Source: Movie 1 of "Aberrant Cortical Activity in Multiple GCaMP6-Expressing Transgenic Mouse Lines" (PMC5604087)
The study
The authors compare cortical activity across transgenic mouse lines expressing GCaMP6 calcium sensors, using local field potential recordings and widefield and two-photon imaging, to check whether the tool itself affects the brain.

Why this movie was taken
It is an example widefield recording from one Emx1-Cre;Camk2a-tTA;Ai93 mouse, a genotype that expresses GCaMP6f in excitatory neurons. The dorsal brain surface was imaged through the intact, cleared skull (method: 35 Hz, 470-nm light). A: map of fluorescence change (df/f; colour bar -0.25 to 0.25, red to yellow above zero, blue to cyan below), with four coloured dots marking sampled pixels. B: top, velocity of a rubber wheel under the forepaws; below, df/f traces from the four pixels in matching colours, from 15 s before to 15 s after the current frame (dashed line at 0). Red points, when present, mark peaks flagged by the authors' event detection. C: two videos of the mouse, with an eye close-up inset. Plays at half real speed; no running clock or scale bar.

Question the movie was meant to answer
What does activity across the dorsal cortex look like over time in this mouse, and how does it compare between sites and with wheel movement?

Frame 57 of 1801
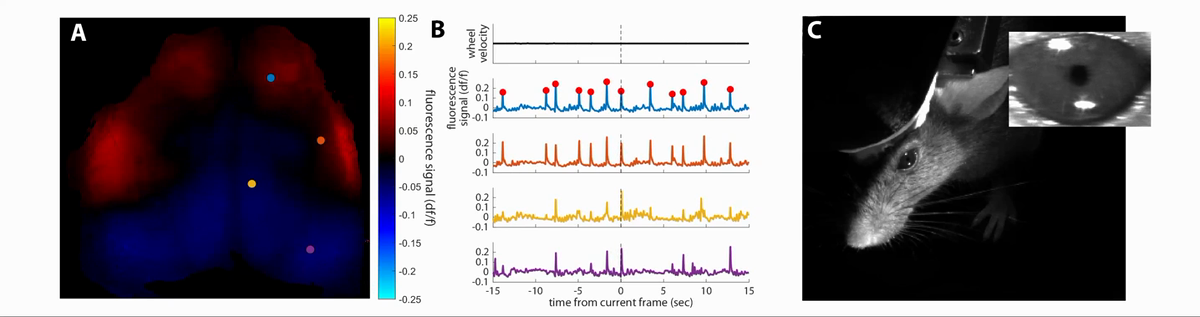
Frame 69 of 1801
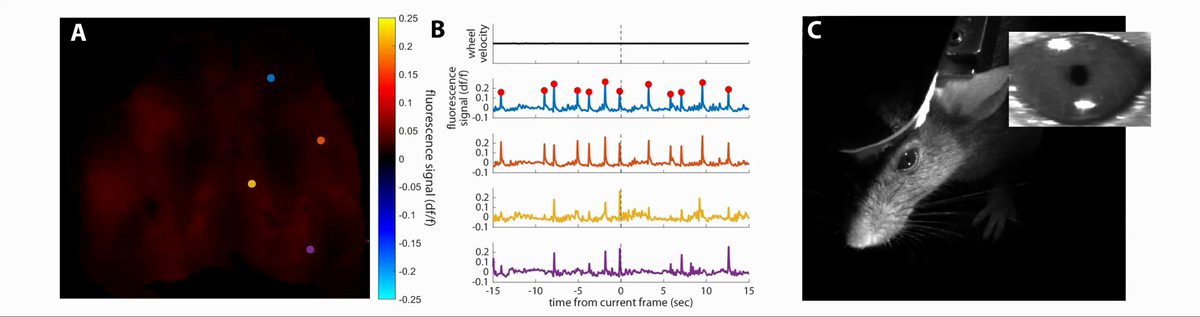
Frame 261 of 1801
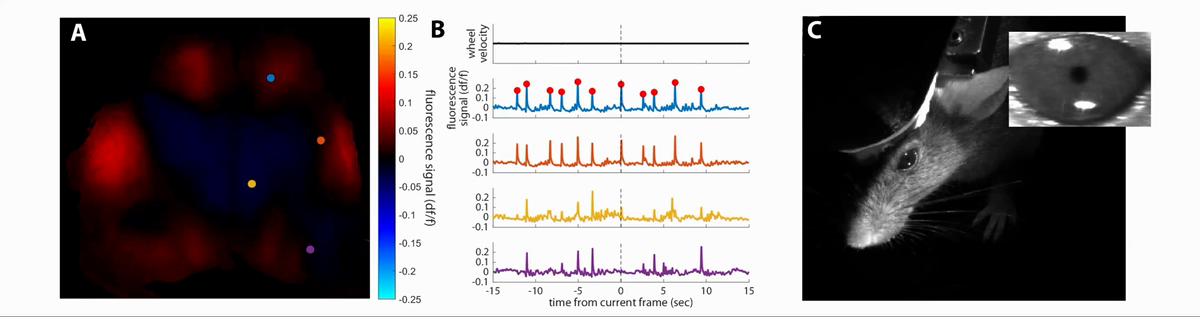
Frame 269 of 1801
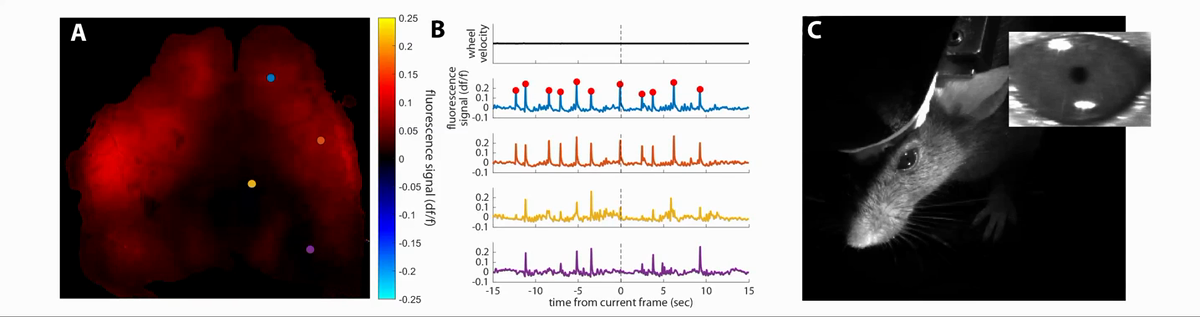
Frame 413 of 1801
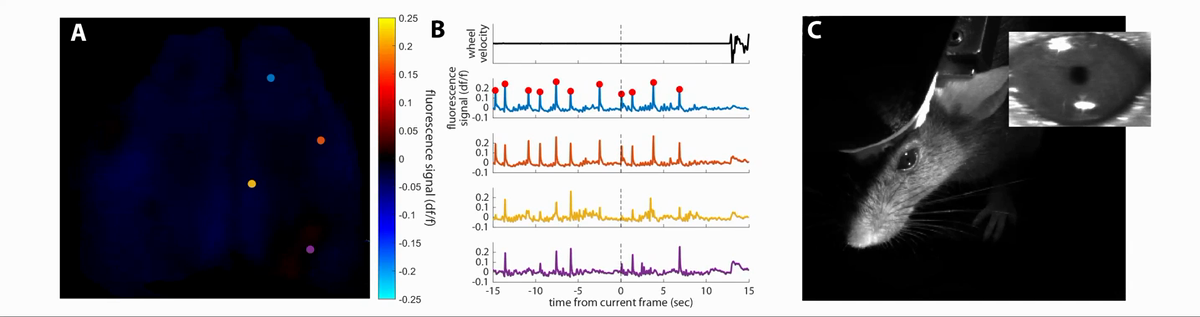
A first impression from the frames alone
Posterior and midline cortex deepens below its pre-event level while the front and sides ignite, then may flip positive. Seen: between frames 52 and 57 (under 0.1 s) frontal and lateral cortex light up while retrosplenial and posterior cortex becomes more negative than just before. Central cortex also dips at frame 261 and retrosplenial cortex at frame 493; in the first and fourth events the depressed posterior areas become active within about 0.1 s. Established: blood-volume signals normally take several hundred milliseconds or more to develop, so they are unlikely to cause such a fast dip. Inference: a fast surround suppression by feedforward inhibition, or brief withdrawal of common excitation, may precede recruitment. Baseline subtraction or low-rank reconstruction could instead create a compensating negative signal. The notes treated this dip mainly as a state, not as a fast event of its own.

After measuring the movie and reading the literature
Posterior dip at seizure-like flashes does not recur
In one of six seizure-like flashes the back and midline of the mouse cortex dimmed clearly as the front and sides lit up, but it was already dimming before, the other flashes showed no comparable drop in those areas, and neither did six flashes in a second mouse.

The tests that would settle this claim, raw onset-aligned fluorescence and posterior or inhibitory-cell recording, cannot be run here. What can be tested is whether posterior and midline cortex sinks at discharge onset, beyond its own swings, and repeatedly. It does so clearly at 1 of 6 mapped onsets in Movie 1 and 0 of 6 in Movie 2, another mouse of the same genotype.

At frame 57 lateral cortex rises from -0.03 to +0.07 df/f while retrosplenial and visual cortex sink by about 0.010 to 0.014. The area is broad and roughly bilateral. In a fixed posterior region the drop exceeds what previous level and slope predict (z -2.31; midline -1.70), and 13% of pixels go below their quiet minimum. So this one event is somewhat unusual. But the same sites had fallen as much or more in the previous 67 ms, before ignition was visible, and it is the best of six.

The other cited frames are weaker. At 261 central cortex falls slightly after a larger earlier fall. At 493 retrosplenial cortex does not deepen; it stays blue while surroundings turn red. Fixed-region residuals at the other five onsets are between -0.3 and +1.2. An artificial dip of 0.02 is detected at five of six onsets. Movie 2 was sensitive at only two of six, so its absence is weaker evidence.

One result goes against a purely ordinary reading. Mean cortex was falling in the step before all six Movie 1 onsets (p=0.003), though not in Movie 2 (p=0.47). This was found after looking, is uncorrected and comes from one 30-s recording. It suggests a pre-discharge fall, not suppression caused by the discharge; its cause is untested.

I judge ordinary fluctuation most likely (about 75%), withdrawal of drive 13%, resampling or reconstruction 6%, discharge-triggered suppression 5%.

The paper describes where events spread, not a dip, and none of its six figures aligns posterior cortex to frontal onset. The nearest study, widefield calcium imaging of drug-induced interictal events, reported no surrounding decrease and noted that excitatory-cell calcium may miss inhibition (PMC5550430). Feedforward inhibition ahead of ictal spread is known from slices (PMC6462485).

Limits: 67-ms stills, six onsets per movie, two mice, and a failed panel-B check. A pause under about 30 ms could be missed.

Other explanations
1. Withdrawal of common drive just before discharge, about 13%. For: mean cortex falling before 6 of 6 Movie 1 onsets, p=0.003. Against: found after looking; 2 of 6 in Movie 2, p=0.47; low level before onset not significant (p=0.10 and 0.44). Cause untested.
2. Fast surround or feedforward suppression triggered by the discharge, about 5%. For: frame 57 sign, breadth and z -2.31. Against: 1 of 6 and 0 of 6; decline starts before visible ignition. Mechanism untested.
3. Resampling undershoot or reconstruction from 500 components (Methods), about 6%. Against resampling: dip does not track the next rise across pixels (r -0.12 at 57, +0.23 at 261, +0.53 at 417, -0.42 at 493), but signs are mixed, so this is weak. Reconstruction cannot be tested without raw data.
4. Blood-volume absorption, about 1% for the 67-ms step: too slow; may affect slower baseline.

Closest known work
Nearest, PMC5550430 (passages opened): widefield GCaMP of picrotoxin-evoked interictal events in awake mouse visual cortex; reports no fluorescence decrease around epileptiform activity and notes excitatory-cell calcium may miss subthreshold inhibition. Same signal and question; differs in focal drug model. My mostly negative result agrees, so nothing is left as new from the dip itself.
PMC6462485 (passages opened): slices in zero magnesium; PV and SST interneurons restrain pyramidal cells ahead of ictal wavefronts. Local, in slices, not distant cortex in vivo.
PMC7907164 (passages opened): rat model; power decreases from about 200 ms before interictal spikes. Nearest to the pre-onset fall, but LFP power in the spike onset zone, not cortex-wide calcium.
PMC5604087 (opened): source; does not report it.

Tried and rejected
Site traces; pixel maps and ringing correlation; quiet null and injected dip; fixed regions, same-selected null, prior-step test. Low level before onset as a trigger: not significant. Panel-B edges for all 12 flagged events failed: yellow and purple edges clipped, lines blur over 100 ms or more. Consecutive frames do not exist in the decode. Not possible here: raw onset-aligned averages, posterior spiking, inhibitory-cell imaging.

